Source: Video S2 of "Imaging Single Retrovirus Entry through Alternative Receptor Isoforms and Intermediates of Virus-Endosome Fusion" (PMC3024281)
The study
The authors label virus particles carrying the avian retrovirus envelope protein EnvA with fluorescent markers and follow single particles in living CV-1 cells that express one of two forms of the TVA receptor, transmembrane (TVA950) or GPI-anchored (TVA800).

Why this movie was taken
It follows one double-labelled particle, which the caption says is marked by an arrowhead, in cells expressing TVA950. Viruses were bound in the cold, then warmed to 37°C. Green is ecliptic pHluorin on the viral membrane (EcpH-TM), which dims strongly at mildly acidic pH and is lost in the background at about pH 6.2 or below. Red is HIV-1 Gag-mCherry in the viral core, much less pH-sensitive and used as a tracking reference. Single panel; the printed clock (h:min:s) runs from 0 to about 6 min 16 s. The caption counts time from warming, but the related figure uses an arbitrary zero, so the clock's origin is unsure. No scale bar is visible in the frames supplied.

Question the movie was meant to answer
How do the particle's position and its green signal, relative to red, behave over time?

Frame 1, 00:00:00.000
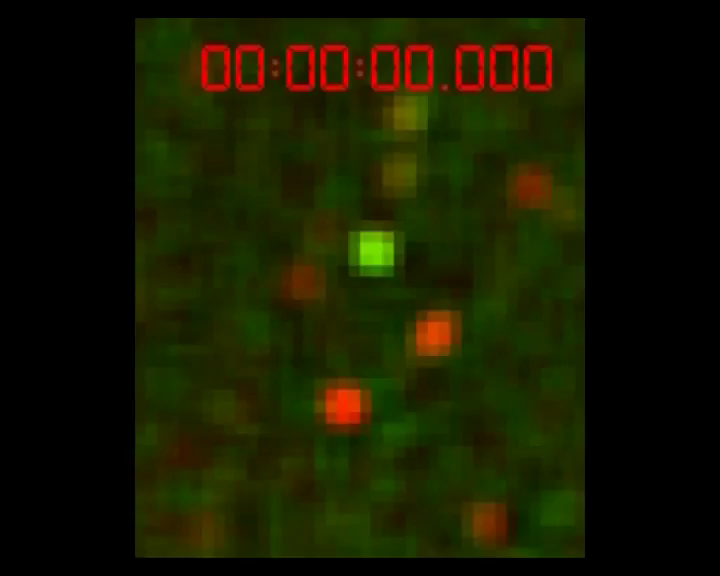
The system is single retrovirus-like particles entering CV-1 cells through TVA950, the transmembrane receptor. EnvA on the particle's envelope binds TVA950; from other work, this primes EnvA at neutral pH, and endosomal acid then drives it to fuse the viral and endosomal membranes, letting the core reach the cytosol. Cold binding holds particles at the surface, and warming lets endocytosis proceed. EcpH-TM, probably exposed on the outside of the envelope, reports the pH around the particle, while Gag-mCherry keeps the core trackable as EcpH dims. The experiment asks when, and where along its path, a particle meets acid.

The particles now differ widely. One is dominated by EcpH with some mCherry, so its envelope most likely sits near neutral pH, at the surface or in a compartment not yet acidified. Two others are dominated by mCherry with little EcpH, and several fainter ones are mixed or mostly mCherry. The mCherry-rich particles may already be in acidic endosomes, or may simply carry little EcpH; one frame cannot decide, nor show whether any has fused. No arrowhead is visible here, so the tracked particle is not yet certain. Cell borders are not resolved either, so the frame cannot place any particle at the surface or inside the cell.

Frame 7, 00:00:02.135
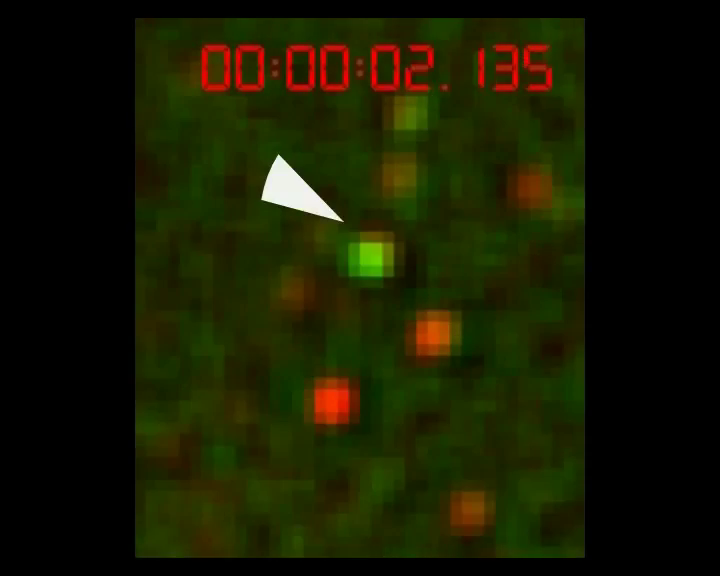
The arrowhead now picks out the EcpH-dominated particle, settling which one is tracked. Over these two seconds it stays bright in EcpH, so its envelope has met no detectable acid and most likely remains near neutral pH, at the surface or in a compartment not yet acidified. It shifts only slightly. The EcpH and mCherry signals sit slightly apart, and the offset reverses between frames, so it probably reflects jitter between the two colour exposures rather than core separating from envelope.

Two mCherry-rich particles, the brightest and a dimmer one farther from the tracked particle, move a short distance while others barely shift, so this is not whole-field drift. Each is probably being carried or diffusing on its own, perhaps inside endosomes, but two seconds cannot separate directed transport from random motion. The small colour changes in the faint particles are no larger than noise and do not show a pH change.

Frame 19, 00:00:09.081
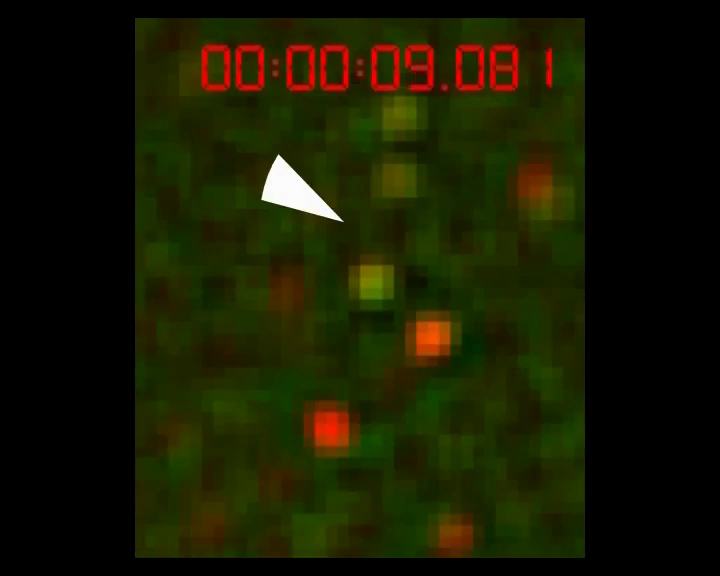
The tracked particle has probably begun to meet acid. Its EcpH signal holds until about 4.5 s, weakens unevenly with a partial rebound at 8 s, then drops sharply by 9 s, while its mCherry persists and the two labels now look nearly balanced. Loss of focus should dim both labels, so a falling pH around the envelope, as in a newly formed endosome, fits better. The sharpest drop rests on one frame, however, and EcpH is still visible, so the fall is incomplete and needs confirming. Nothing here indicates fusion.

The particle barely moves from 3.4 to 5.8 s, then shifts quickly toward its near-stationary mCherry-rich neighbour and slows again. This movement precedes the sharpest dimming. A stop-and-go step could be transport of a carrier vesicle along the cytoskeleton, but the brightest mCherry particle and the most distant one drift in a broadly similar direction, so local movement of the cell may contribute.

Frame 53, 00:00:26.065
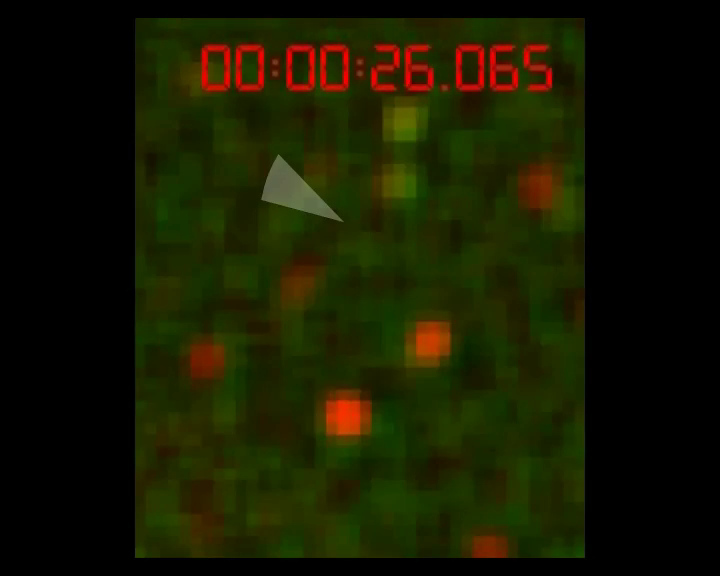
The tracked virus has most likely been carried rapidly inside the cell in an endosome that finished acidifying just after it arrived. Its EcpH holds near half strength from 9 to 12 s, which confirms the earlier partial drop. The run itself lasts only from about 12 to 15–16 s: at 13–14 s mCherry overtakes and passes a faint, nearly stationary mCherry particle, with EcpH trailing behind. That gap probably reflects fast movement between the two colour exposures, not the core leaving its envelope. The virus still carries some EcpH at its resting place at 16.3 s, and loses it by 17.4 s.

From then on EcpH stays at background while mCherry persists, suggesting a pH at or below about 6.2. Two distant particles keep their EcpH, so general bleaching is unlikely. The fast run exceeds its neighbours' drift, which favours motor-driven transport, probably along microtubules, over cell movement. Acid should now be able to trigger EnvA. Persistent mCherry does not speak against fusion, because uncleaved fluorescent Gag used in closely related work could not report it (PMC4749635).

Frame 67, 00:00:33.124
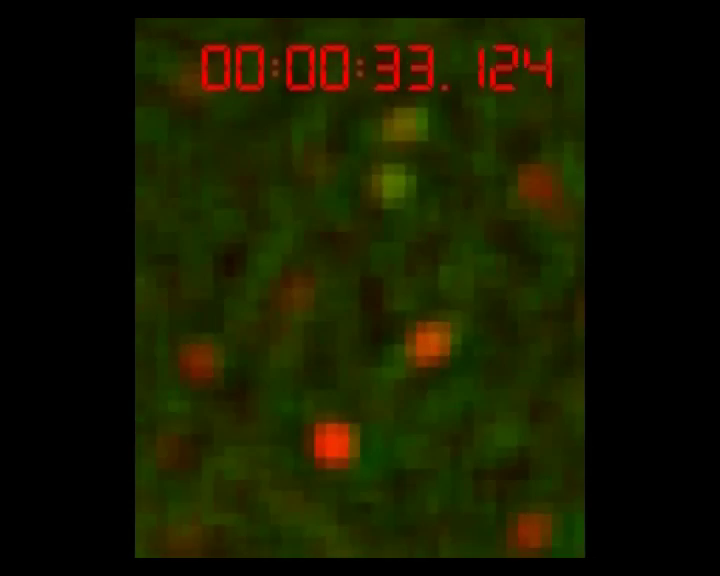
The tracked virus appears to be resting in an endosome that stays acidic. The arrowhead disappears after 26 s, so I follow it by continuity: it is the mCherry particle beyond the faint one it passed, visible in every frame, and it now only jitters about one spot. Its core signal is steady and its EcpH stays at background. In similar particles this kind of sensor faces outward (PMC4749635), so it most likely reads the endosome lumen and its darkness says that the lumen remains acidic. It cannot show whether EnvA has been triggered or has fused.

Other particles show how intermittent movement is in this cell. The brightest mCherry particle stays put until about 28 s, then moves mostly between 30 and 32 s. Over the same two seconds, a distant mCherry particle jumps in a different direction, while the mCherry-rich particle nearest the brightest one barely moves. Such independent, stop-and-go steps probably reflect motors engaging separate carriers, which weakens local cell movement as an explanation. The two EcpH-retaining particles only flicker, again arguing against general bleaching.

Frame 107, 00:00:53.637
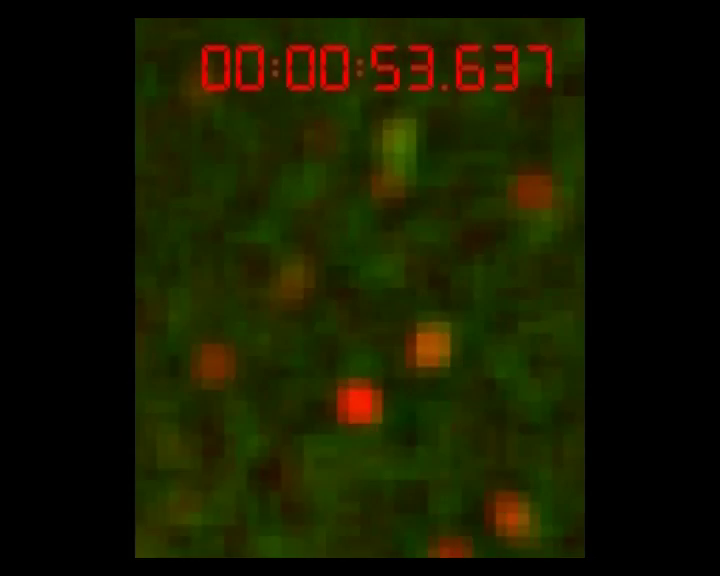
The tracked virus remains parked in an acidic endosome. Its core, followed without a break, wanders about one spot for twenty seconds with no sustained run, consistent with a carrier that is tethered or not engaged with motors. Its EcpH stays at background on average and mCherry stays visible, so nothing suggests that the lumen is losing its acidity or that the virus has left it.

The brightest mCherry particle stays nearly still until about 43 s, steps by 46 s, slips back slightly by 50 s, then jumps toward its mixed-label neighbour by 54 s. That neighbour hardly moves, so this is independent, intermittent transport, probably motor-driven, and the two remain separate.

The two EcpH-retaining particles draw closer. At 54 s the lower one looks mCherry-rich, but this is a single frame in which the two overlap; its EcpH fluctuates around an unchanged level over the interval, so it has not clearly met acid.

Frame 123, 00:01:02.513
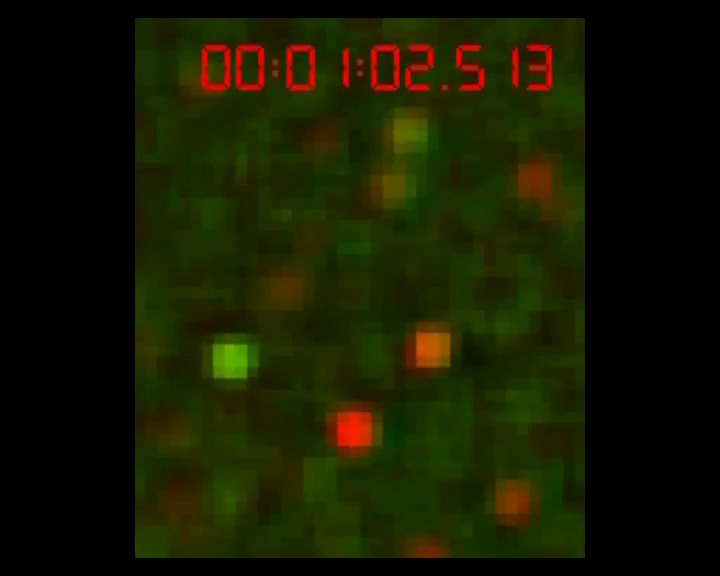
The tracked virus's envelope has abruptly returned to a near-neutral environment. EcpH is still at background at 59 s, just detectable at 60 s, clear by 61 s, and by 62.5 s has regained most of its starting strength. The mCherry spot is visible in every frame through the change, keeps about the same brightness and shifts only slightly, and no other EcpH-bright particle approaches, so this is almost certainly the same virus rather than a replacement.

The likeliest cause is recycling: an endosome delivering the virus to the cell surface in one exocytic step. With a similar outward-facing EcpH sensor, HIV-1 particles showed the same fast recovery after acid dimming and were judged to have returned to the surface (PMC4749635). An endosome that suddenly lost its acidity is also possible. The recovery is not evidence of fusion, because the sensor reads the outside of the envelope.

The brightest mCherry particle reverses away from its mixed-label neighbour after 58 s, consistent with bidirectional transport. The EcpH-retaining pair keeps both labels.

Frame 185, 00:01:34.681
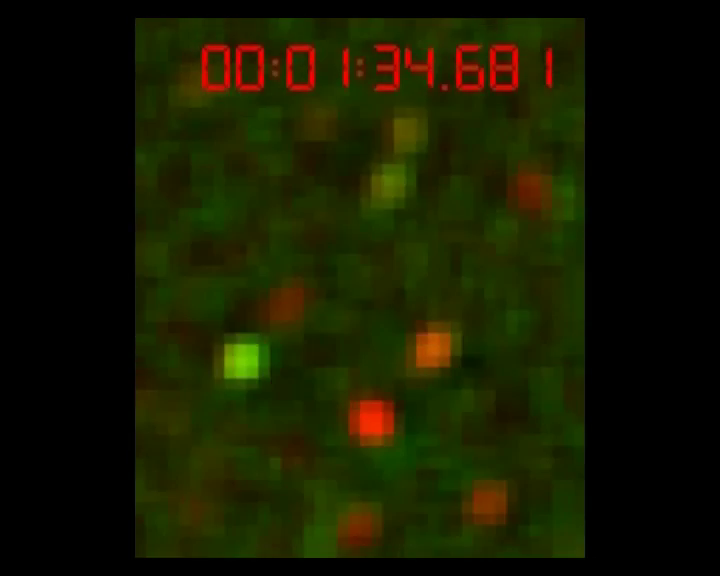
The tracked virus's envelope stays in near-neutral surroundings, so the EcpH recovery was a lasting change rather than a flicker. EcpH climbs until about 66 s, to roughly its starting strength, then eases down slightly; from 75 to 95 s it averages about a tenth less than just after the recovery. mCherry is steady. Sustained brightness fits a virus recycled to the surface better than a brief lapse in endosome acidity, though a compartment that is no longer acidified remains possible. Neither shows fusion.

The particle creeps away from the faint mCherry particle until about 78 s, then jumps back toward it by 84 s and largely settles. The faint particle barely shifts, so this is not whole-field movement. The abrupt reversal suggests a carrier re-engaging motors, though a surface virus dragged by the membrane or cortex is possible.

The brightest mCherry particle wanders without a sustained run, while its mixed-label neighbour stays anchored. The EcpH-retaining pair only fluctuates, showing no lasting pH change.

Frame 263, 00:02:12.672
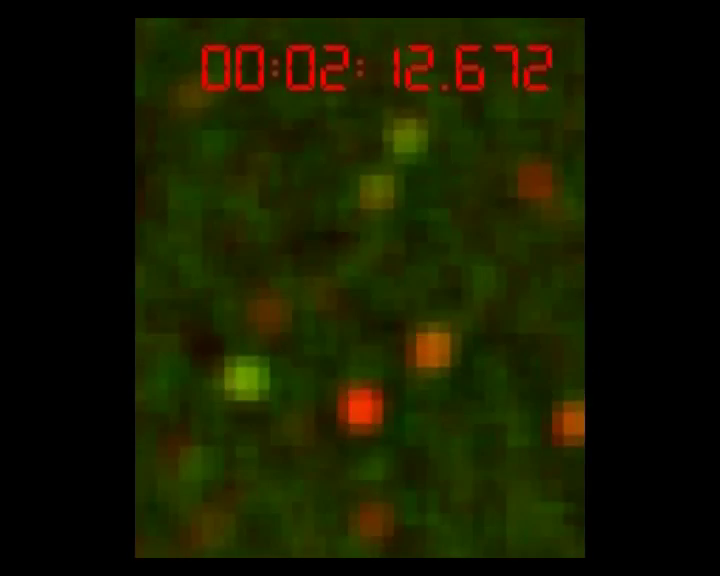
The tracked virus stays near neutral and locally confined while its EcpH begins a slow decline. It backs away from the faint mCherry particle, returns by 114–120 s and retreats again by 133 s. This back-and-forth without a net run fits a surface virus held by the cortex or a tethered carrier. Averaged over the interval's second half, EcpH is about a quarter below its level just after recovery, while mCherry is unchanged. The EcpH of the retaining pair does not fall over the same time, so bleaching is a poor explanation; slight acidification, as in a newly closed pocket, or gradual loss of EcpH from the envelope are possible. It is nothing like the earlier abrupt loss.

Long-range transport remains active nearby. The mCherry-rich particle at the far side of the brightest one makes a sustained outward run and leaves view after 114 s. Another mCherry-rich particle, probably different, enters by about 116 s and runs along the field edge. Their directed paths favour motors, whereas the brightest particle wanders and its mixed-label neighbour stays anchored. The EcpH-retaining pair separates slightly, so these particles remain distinct.

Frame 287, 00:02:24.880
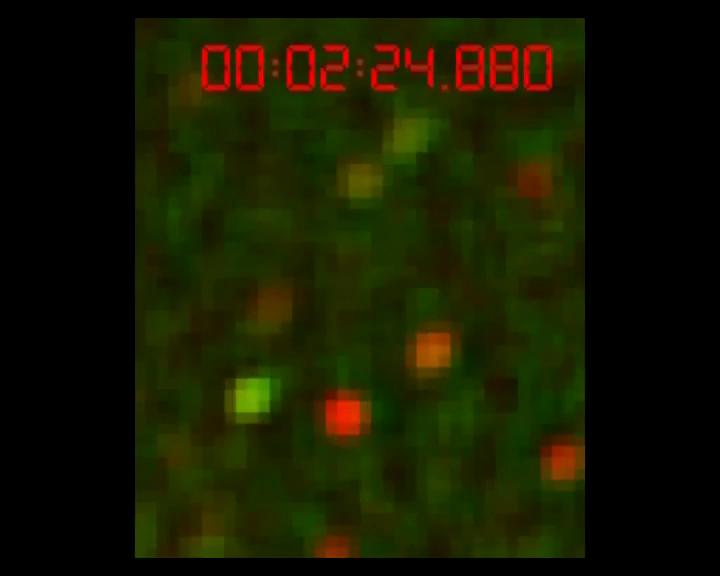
The tracked virus remains near neutral, with EcpH pausing in its slow decline. Single frames dip near 135 s and brighten by 139 s, but the average over these twelve seconds equals that of the preceding twenty, about three quarters of the level just after recovery. mCherry is steady. These short swings are noise around a reduced level, not a return to full strength, and the signal alone cannot tell a surface virus from one in a barely acidified compartment.

The particle slips a little farther from the faint mCherry particle, mostly before 137 s, then nearly stops, again suggesting tethering or confinement.

The brightest mCherry particle edges toward the tracked virus. The two stay separate and keep contrasting labels, so nothing indicates that they share a compartment.

The mCherry-rich particle at the field edge steps between 139 and 141 s, and the one beyond the brightest steps outward by 143 s, while the mixed-label neighbour holds still. These staggered movements fit independent carriers intermittently engaging motors.

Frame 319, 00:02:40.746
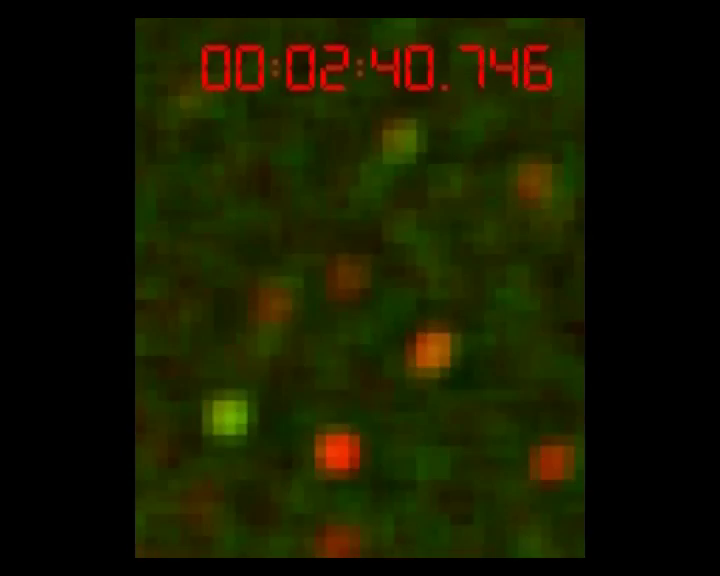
One member of the EcpH-retaining pair breaks away and meets acid once it has been moved. The lower virus steps off by 147 s, pauses until about 150 s, covers most of its run by 152 s and stops beside the faint mCherry particle, while its partner barely shifts. Start, stall, fast run and arrest suggest a carrier vesicle on motors, probably inside the cell. Its EcpH is somewhat weaker after the run but still clear at 157.5 s; it then falls to background by 161 s with mCherry unchanged and the virus parked. Its partner keeps EcpH, so a falling pH in the carrier's lumen is the best reading.

The tracked virus, followed by continuity, remains EcpH-dominated, close to its recent level. It slips away from the faint particle mainly between 147 and 149 s, then only creeps, consistent with renewed tethering.

The brightest mCherry particle shuttles back and forth, then steps outward by 161 s, while its mixed-label neighbour stays anchored.

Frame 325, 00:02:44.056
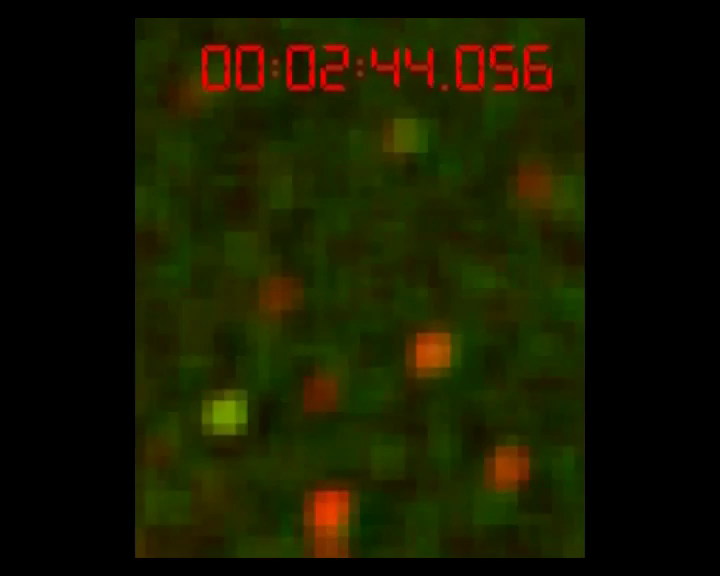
The virus that broke away from the EcpH-retaining pair runs again, now in an acidic carrier. It starts slowly until 162 s, covers most of its path by 163 s and stops. Its mCherry keeps the same brightness from frame to frame while EcpH stays near background, which confirms the loss seen when it was parked. Acidification therefore came before this second run, not because of it. A fast run ending in arrest favours motor-driven transport of an endosome.

The tracked virus barely shifts and remains EcpH-dominated, so it is still near neutral and confined; its slight further dimming is too small to judge over three seconds.

The brightest mCherry particle now makes a steady outward run and reaches the mCherry-rich particle at the field edge. Their signals overlap, but this does not show that their carriers have fused. Another mCherry-rich particle steps inward, mostly before 163 s, while the mixed-label neighbour stays anchored, so transport remains carrier-specific.

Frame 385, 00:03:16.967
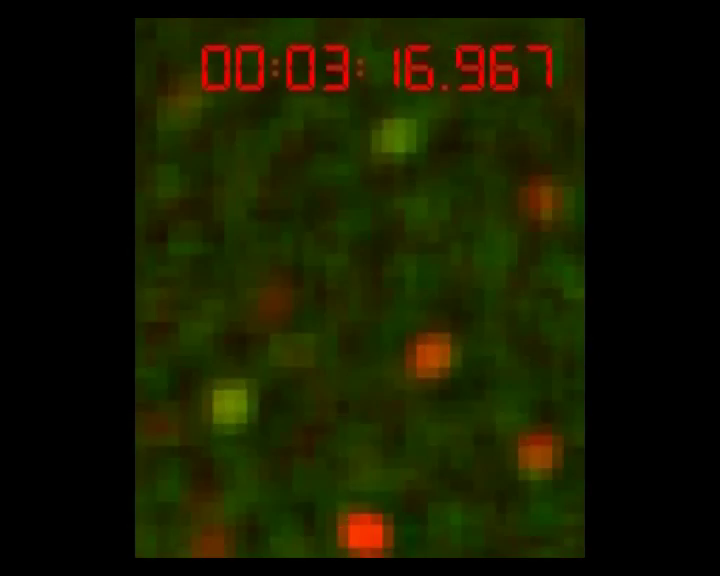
The tracked virus stays confined while its EcpH keeps sinking. It jumps inward and away from the faint mCherry particle by 174 s, returns most of the way by 180 s and then only jitters. A jump and return suit a tethered carrier briefly pulled by motors, or a surface virus dragged by the cortex. Averaged from 180 to 197 s, EcpH is about half its level just after recovery, while mCherry and the EcpH of the particle left behind by the breakaway virus hold steady. Slow acidification around the envelope, or gradual loss of EcpH from it, explains this better than bleaching.

The breakaway virus advances until about 171 s, reverses by 174 s while the tracked virus moves the opposite way, then turns again, runs past the tracked virus by 178 s and stops near the field edge by about 181 s. These reversals, independent of its neighbour, show bidirectional, probably motor-driven transport. Its EcpH stays at background throughout, consistent with a lasting acidic lumen.

The brightest mCherry particle and the one it reached now appear as a single compact spot that creeps along the field edge, so they may share a carrier, although one could have left view.

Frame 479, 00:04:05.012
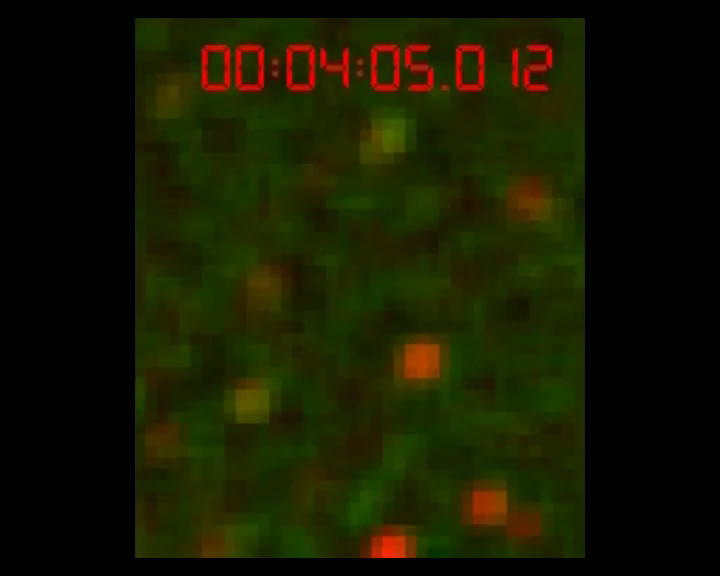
The tracked virus remains confined, and its EcpH continues to fade gradually. EcpH and mCherry look more balanced from about 220 s, and over 229–245 s EcpH averages roughly a third of its level just after recovery, with mCherry unchanged. The EcpH-retaining particle that stayed behind loses only about a sixth of its signal over these last tens of seconds, so bleaching or focus can explain only a small part. The decline is far slower than the early loss. That fits a compartment acidifying gradually, perhaps after the virus was taken up again; EcpH slowly leaving the envelope would look similar. The virus creeps toward the faint mCherry particle until 221 s, then slips back, as expected for tethering.

Nearby carriers move bidirectionally. The brightest mCherry particle drifts inward until 221 s, then reverses and starts to leave view. An mCherry-rich particle runs toward it by 221 s, backs off by 229 s and advances again, probably through intermittent motor engagement. A dimmer particle enters by 213 s, appears to overlap this one at 236 s, and is distinct by 245 s, so their contact gives no evidence of lasting carrier fusion. The mixed-label neighbour stays anchored.

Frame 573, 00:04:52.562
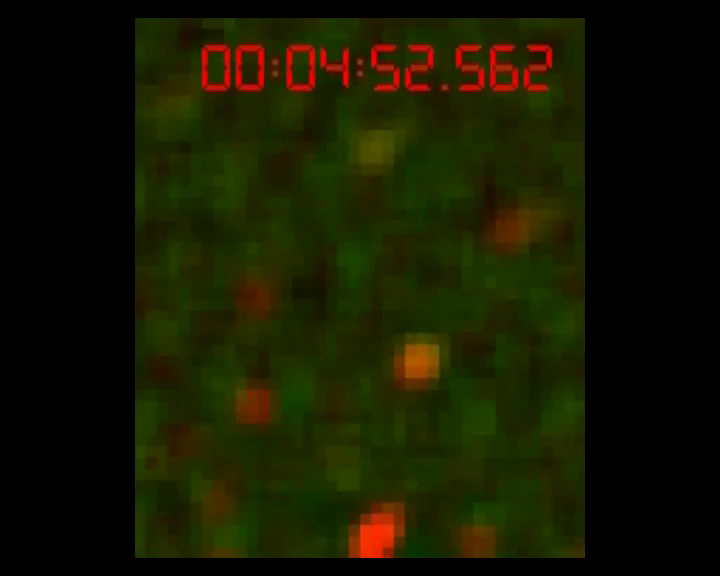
The tracked virus's envelope is losing its EcpH a second time, slowly rather than in one step. The signal averages about a third of its recovered level early in the interval and about a sixth of it by 277–293 s, while mCherry is unchanged. The anchored mixed-label neighbour keeps its EcpH and the virus left behind by the breakaway keeps most of its own, so general bleaching or focus loss is unlikely. The nearly EcpH-free look of the last frame is a dip below this trend. A virus taken up again into a slowly acidifying compartment would fit; so would gradual loss of EcpH from the envelope, which pH alone cannot separate.

Unlike the first loss, this one comes without a long run. The virus steps toward the faint mCherry particle by 261 s, lingers, then slips back a little, so acidification need not accompany long-range transport.

The brightest mCherry particle lingers at the field edge and looks elongated by 293 s, perhaps because another mCherry-rich particle has reached it, but their crossing paths leave identities uncertain.

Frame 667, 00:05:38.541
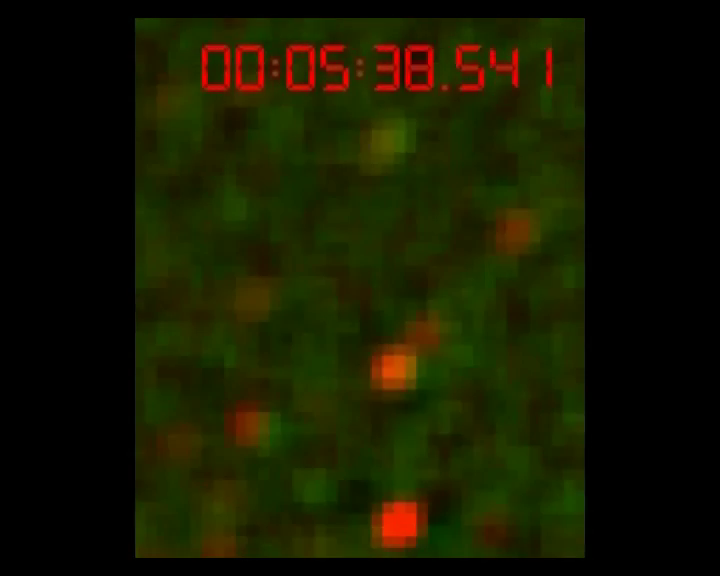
The tracked virus's EcpH stays low, which supports a lasting second loss. Single frames brighten at 300 and 324 s and dim near 315 s, but the average is only about a seventh of the recovered level throughout, still just above background, with mCherry unchanged. The envelope is therefore probably in a mildly acidic compartment, or has kept little EcpH. At 339 s the two labels lie side by side, which exposure timing could explain. The virus slips away from the faint mCherry particle, mostly between 308 and 316 s, then jitters in place, as a tethered carrier would.

A dim mCherry-rich particle travels inward in steps, fastest after 324 s, and meets the long-anchored mixed-label neighbour by 330 s. By 339 s it has probably passed to the far side, while the neighbour has shifted the opposite way. Opposing motors or a tug on shared cytoskeleton could explain this; their separation argues against stable carrier fusion, though the overlap leaves identities uncertain.

The brightest mCherry particle becomes compact by 308 s and moves inward after 324 s.

